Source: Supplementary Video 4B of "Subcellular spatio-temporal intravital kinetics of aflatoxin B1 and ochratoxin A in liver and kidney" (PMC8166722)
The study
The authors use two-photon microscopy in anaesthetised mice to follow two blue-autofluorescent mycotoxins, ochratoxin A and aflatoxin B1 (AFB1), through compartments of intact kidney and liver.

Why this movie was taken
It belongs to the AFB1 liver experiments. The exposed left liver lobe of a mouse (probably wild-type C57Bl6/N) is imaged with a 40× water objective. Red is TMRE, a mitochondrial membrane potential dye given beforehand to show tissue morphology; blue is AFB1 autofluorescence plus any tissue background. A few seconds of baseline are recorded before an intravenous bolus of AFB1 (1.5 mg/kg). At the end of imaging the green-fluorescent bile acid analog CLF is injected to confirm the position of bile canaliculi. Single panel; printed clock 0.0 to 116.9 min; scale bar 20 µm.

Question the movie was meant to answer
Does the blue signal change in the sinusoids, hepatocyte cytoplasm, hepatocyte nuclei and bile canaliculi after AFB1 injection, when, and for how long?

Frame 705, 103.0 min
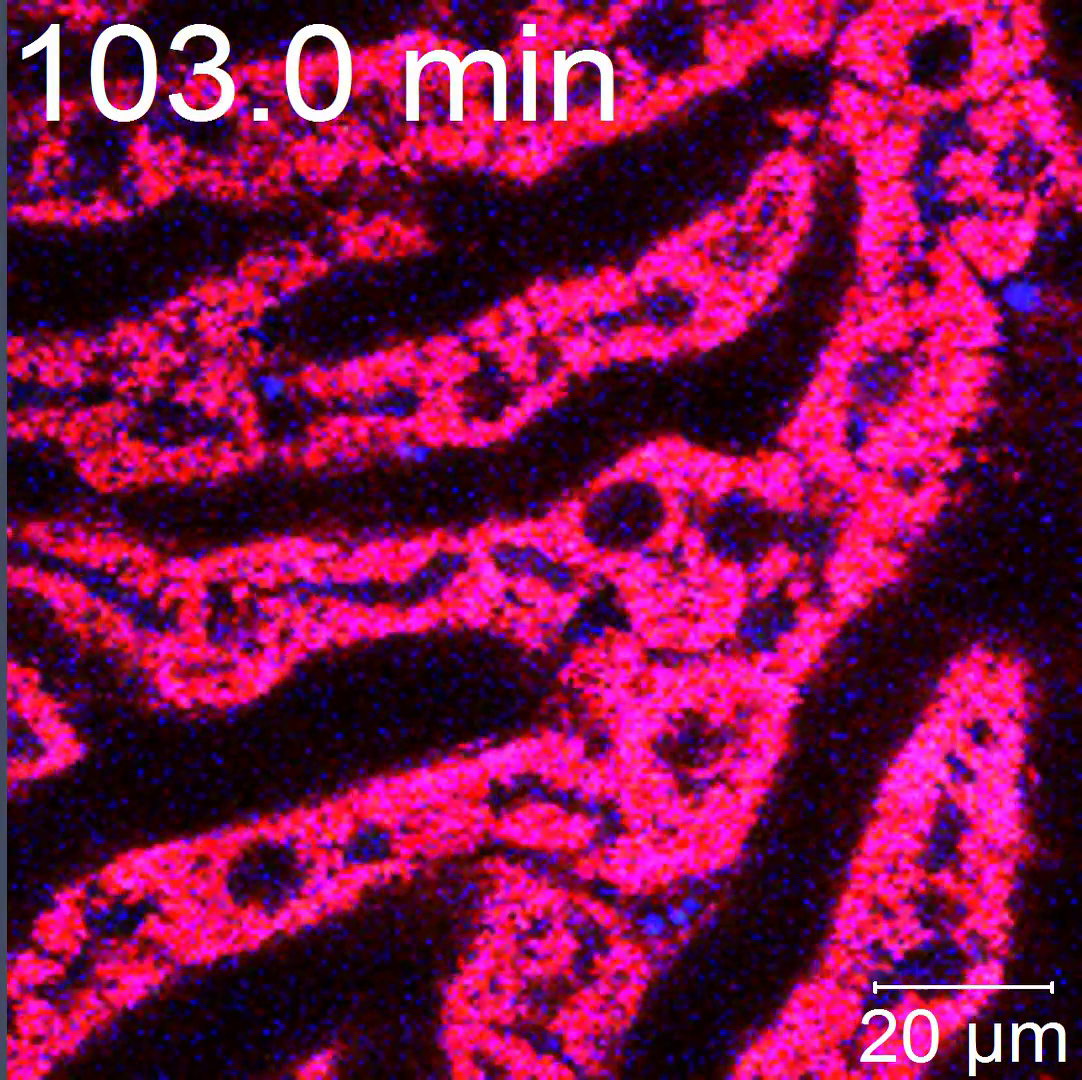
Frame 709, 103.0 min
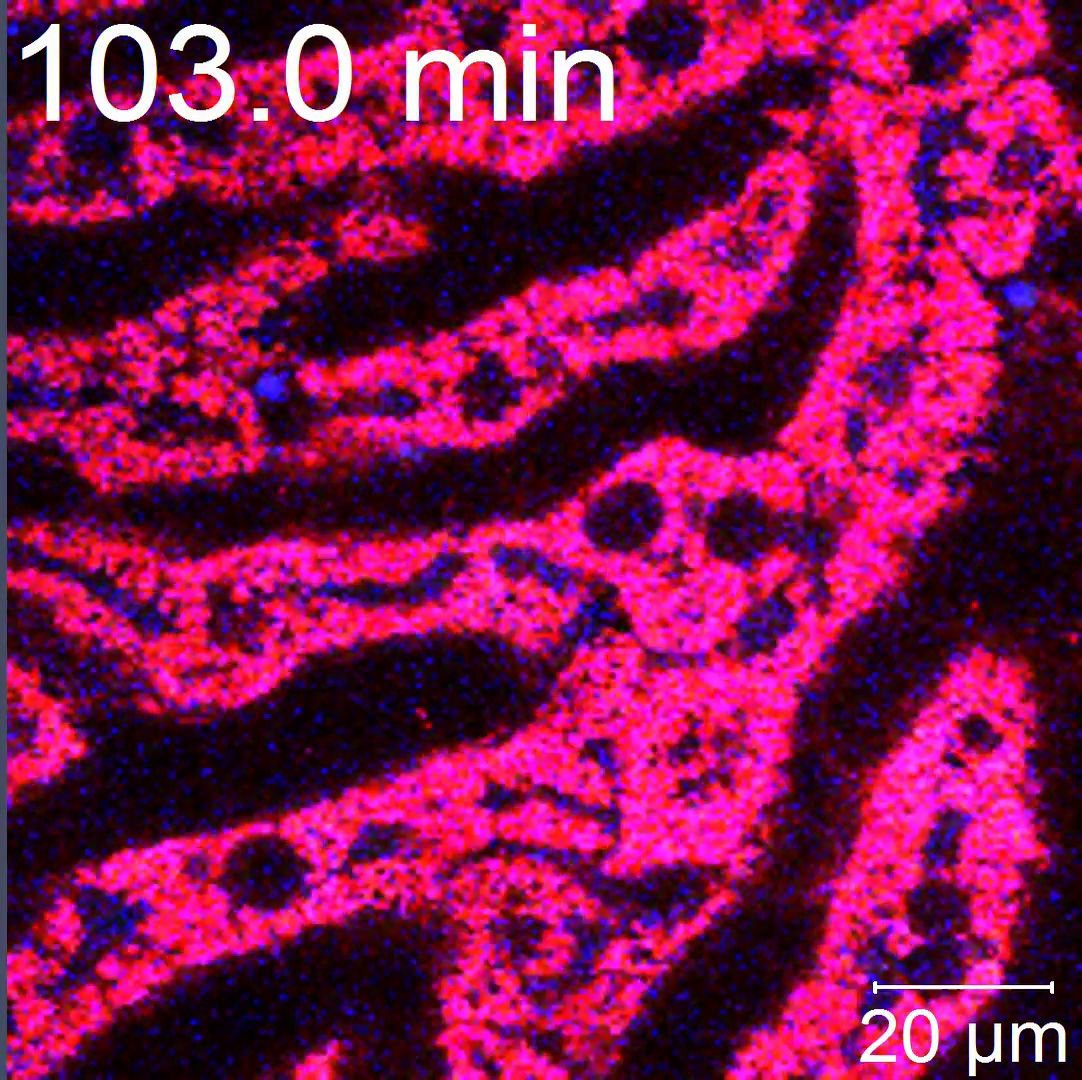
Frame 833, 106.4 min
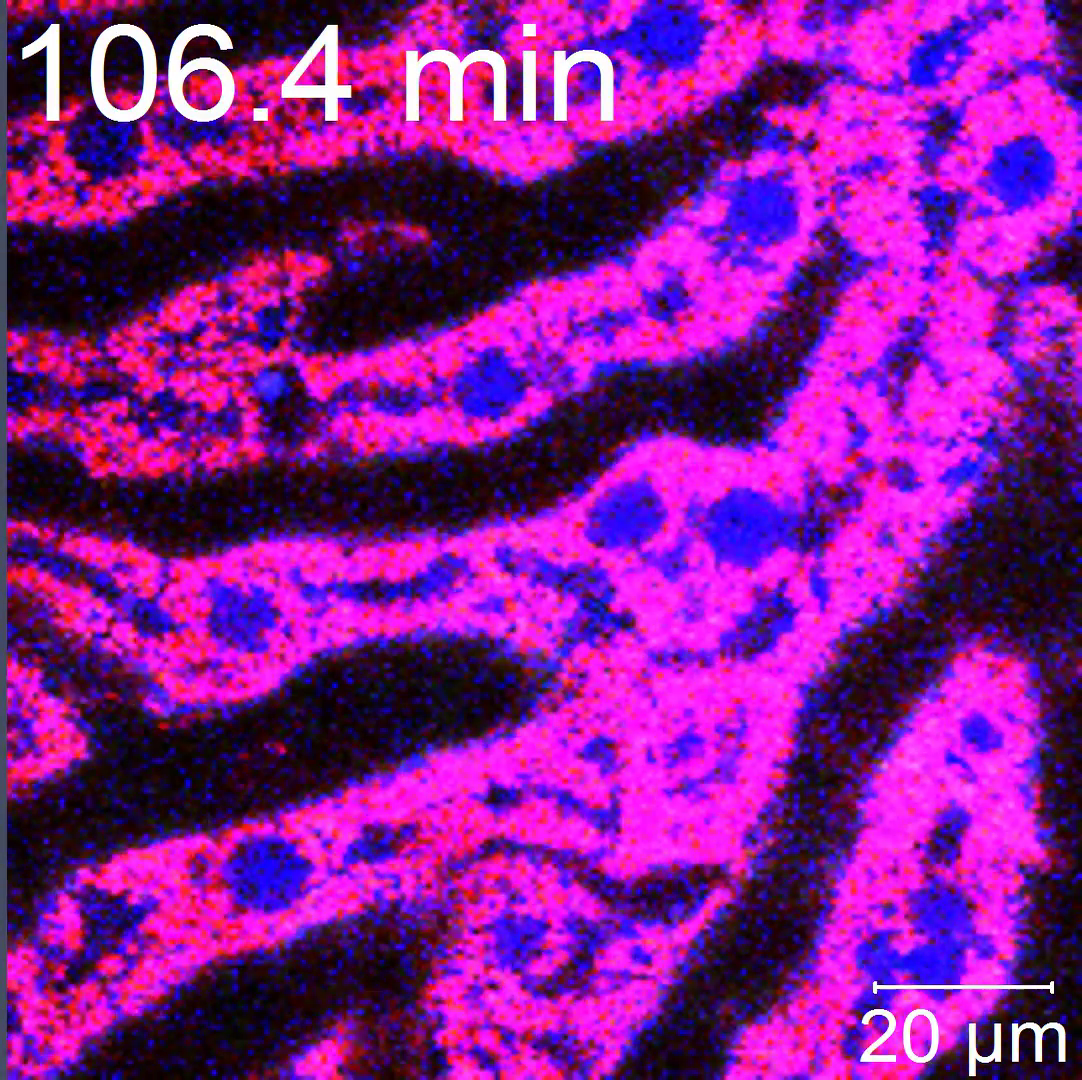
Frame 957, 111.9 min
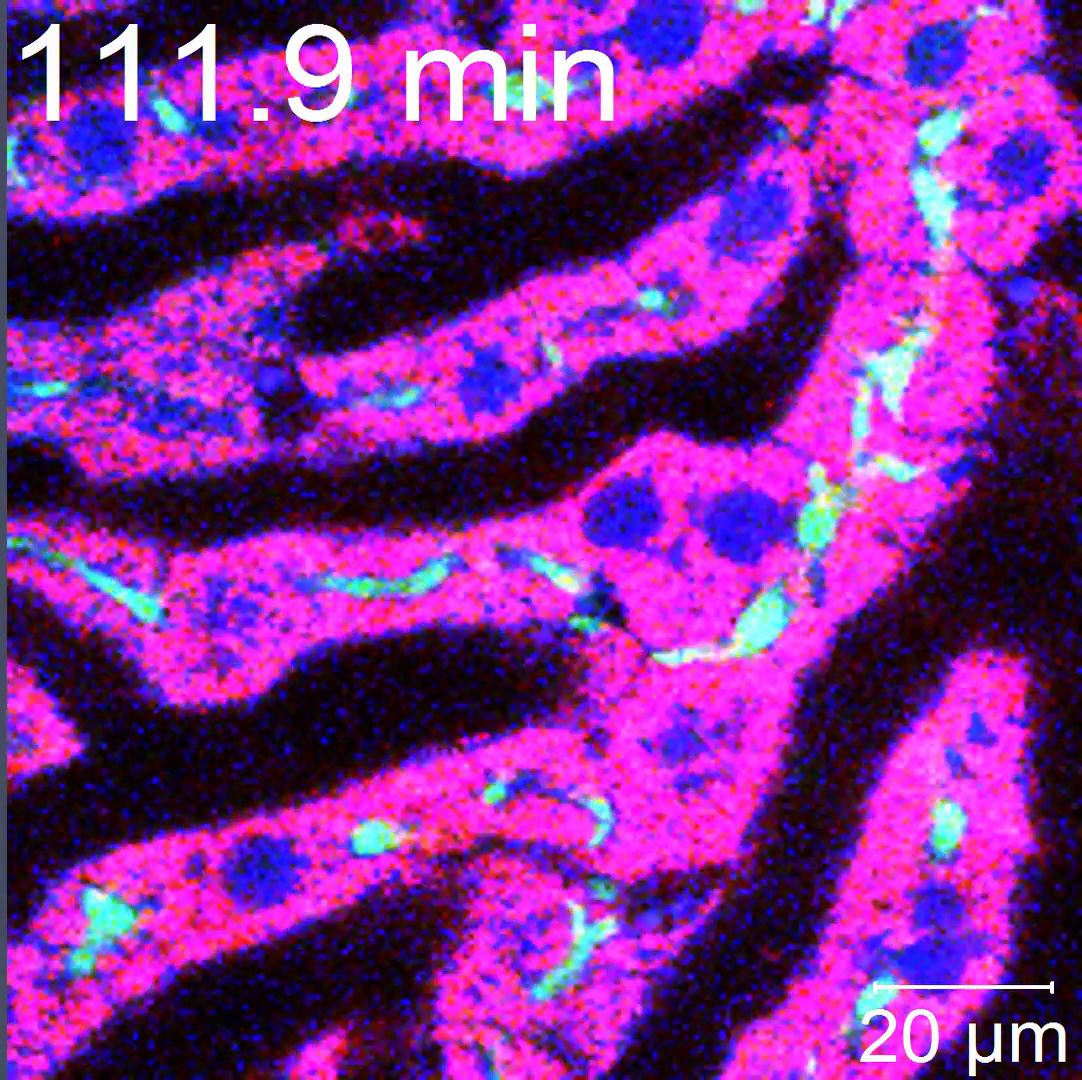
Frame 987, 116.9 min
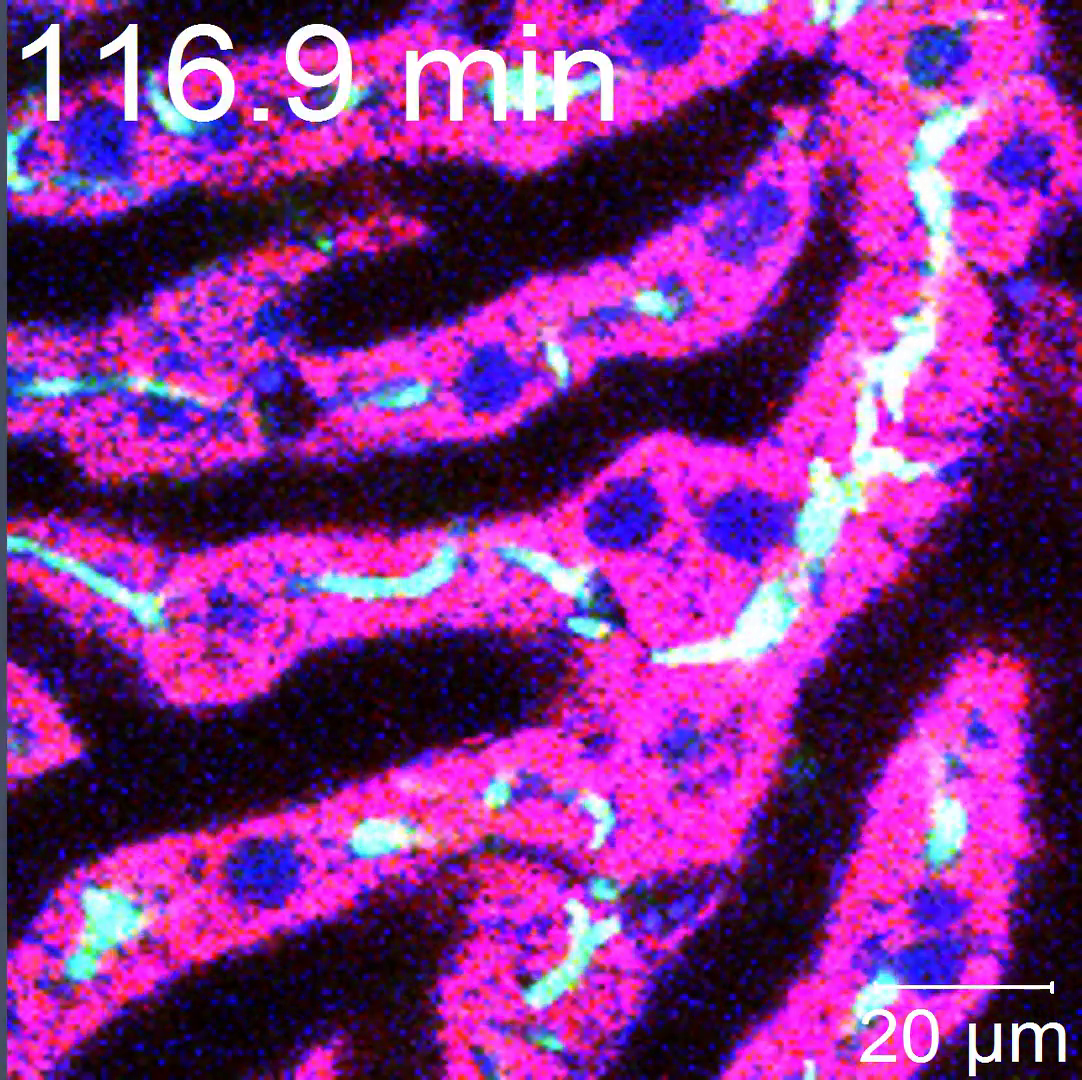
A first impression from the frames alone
Nuclei abruptly refill with a nuclear-permeant fluorophore before CLF becomes visible. Seen: nuclei are almost at pre-dose level at 105.2 min, brighter at 105.7 min, and strongly filled with the cytoplasm by 106.1 to 106.4 min. The CLF haze and sinusoidal rim appear only at about 106.6 to 107.1 min. Established: AFB1 is lipophilic and filled nuclei within seconds in the first pulse, whereas CLF is largely cytoplasmic and then canalicular. Inference: a second AFB1 load, or toxin left in the line and pushed in ahead of CLF, is most likely. Less likely, the CLF injection or its vehicle displaces protein-bound toxin from blood or other tissue. If it is a second pulse, it gives an unplanned within-animal comparison of hepatocytes before and after about 100 min of exposure. It also shows that the earlier nuclear dimming was clearance rather than lost detection. The background does not mention it.

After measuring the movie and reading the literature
Toxin-like signal refills liver nuclei before tracer dye
Near the end of one mouse recording, liver cells and their nuclei fill a second time with blue signal about 40 seconds before the green bile tracer arrives, most likely (but untested) because toxin left in the shared tail-vein catheter was pushed in ahead of the tracer.

The cause cannot be tested with these files: there is no injection log, spectrum, fresh-line or CLF-only control, and only one recording reaches the CLF phase. What is seen is the second filling itself.

After the first AFB1 pulse, whole-field blue fell back to its pre-dose level by 99-103 min (72.4 before, 71.4 after). At about 105.5 min it rose again. Seven of seven nuclei crossed threshold at frames 781-793, before green did in nuclei, sinusoids or cytoplasm; pooled nuclear blue climbed from 68 to 243 while cytoplasmic red did not change. In the full field blue began before green in 102 of 108 tiles, by a median of 42 frames (about 42 s) where TMRE is high and 27 where it is low. The nuclei were not quite at pre-dose level beforehand (51-75 versus 33-47), partly because small all-channel steps at frames 707 and 741, fitting movement or refocusing, had raised the baseline.

The fluorophore behaves like AFB1 and unlike CLF. The nuclear increment is about twice the cytoplasmic one in both pulses (5 nuclei), and tiles fill in the same order (rho = 0.80). CLF instead gives a sinusoidal haze and border rim, as this method has shown before.

Methods state that AFB1 and CLF went through the tail-vein catheter, with no flush or second liver dose described. The simplest inference is toxin left in the line. The second wave has under half the maximum slope and crosses the lobule more slowly. Against it: the rise is large for residue, tile amplitudes of the two pulses correlate only weakly (rho = 0.32), six low-TMRE tiles are not blue-first, and sinusoidal blue rose after, not before, the hepatocytes. A deliberate second dose, as done in kidney, cannot be excluded. Displacement by CLF is unlikely but untested. MOESM4 is the same recording; the other liver movies have no CLF phase.

Consequences are modest. Detection still worked at 105 min, so the earlier dimming was loss of the fluorescent compound, by metabolism or export (the paper notes metabolites may need another wavelength). It is a poor within-animal comparison, because the second dose is unknown and the display clips. Fig. 4 ends before the event, so its half-lives are unaffected. If the line did retain toxin, the first dose was below nominal. Retention in unflushed lines and delivery by a later bolus are known clinically. I score it as a real signal with a probably mundane, experimental origin.

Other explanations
1. Deliberate second AFB1 dose just before CLF (about 22%). For: second doses were given in kidney (Fig. 6), and the rise is large. Against: liver Methods and Fig. 4 legend mention one bolus. Pixels cannot separate it from residue.
2. CLF bleed-through into blue (under 2% as main cause). Against: blue first in 7/7 nuclei and 102/108 tiles; nuclear, whereas published CLF goes sinusoid, space of Disse, cytosol, canaliculus. A small later contribution is possible: sinusoidal blue rises 17 to 33 roughly with green. A CLF-only control is missing.
3. CLF or vehicle displaces AFB1 or metabolites from protein or tissue (about 5%). Against: whole-field blue had returned to baseline, and the lead over visible CLF is about 27-42 s. Not excluded without a fresh-line control.
4. Laser, gain, focus or display change (under 2%). All-channel steps exist at frames 707 and 741 and raised blue baseline, but the rise from 777 is blue-only, progressive and crosses the lobule. Acquisition logs are missing.
5. Endogenous autofluorescence such as NAD(P)H after handling (about 2%). Against: strongest increment is nuclear; NAD(P)H is expected mainly in mitochondria and cytoplasm (established knowledge).

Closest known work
Nearest, opened: PMC8166722 (source). Same: AFB1 entry into cytoplasm and nuclei and slower pericentral filling after the first bolus. Different: second AFB1 doses only in kidney; the pre-CLF rise in liver is not reported. What is left as new is only this unreported carry-over-like event in one movie.
PMC5316407 (opened): CLF in mouse liver by the same type of method, sinusoid, space of Disse, cytosol, canaliculus. Same as the green here; no blue nuclear phase in the passages read, and no AFB1.
PMC3559524 (opened): a bolus through a shared line can flush in residual adenosine. Same mechanism as proposed; different drug and setting.
PMC8210093 (opened): 2-33% of antimicrobial dose can be lost in unflushed infusion lines. Different system.
PMC9525345 (opened): follow-up OTA imaging via tail-vein catheter; no CLF or second dose in the passages found.
PMC8636567 (not opened, listing only): marker contamination of the injection access.
PMC10747845 (not opened): dietary bile acids and AFB1 in chickens, long term.

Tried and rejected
Gain or laser change: red stable. Refocus steps at frames 707 and 741: precede the rise and affect all channels, though they raise the blue baseline. CLF bleed-through as main cause: wrong timing in 102/108 tiles and 7/7 nuclei. Independent repetition: MOESM4 proved to be the same recording; other liver movies have no CLF phase. Dose ratio of the two pulses: not attempted because of clipping. Half-rise lag was ambiguous (79% blue-first), so onset was measured too. Increment-map correlation is not treated as proof, because increments also track baseline brightness. Not run: a matching sinusoidal-blue measurement in pulse 1.

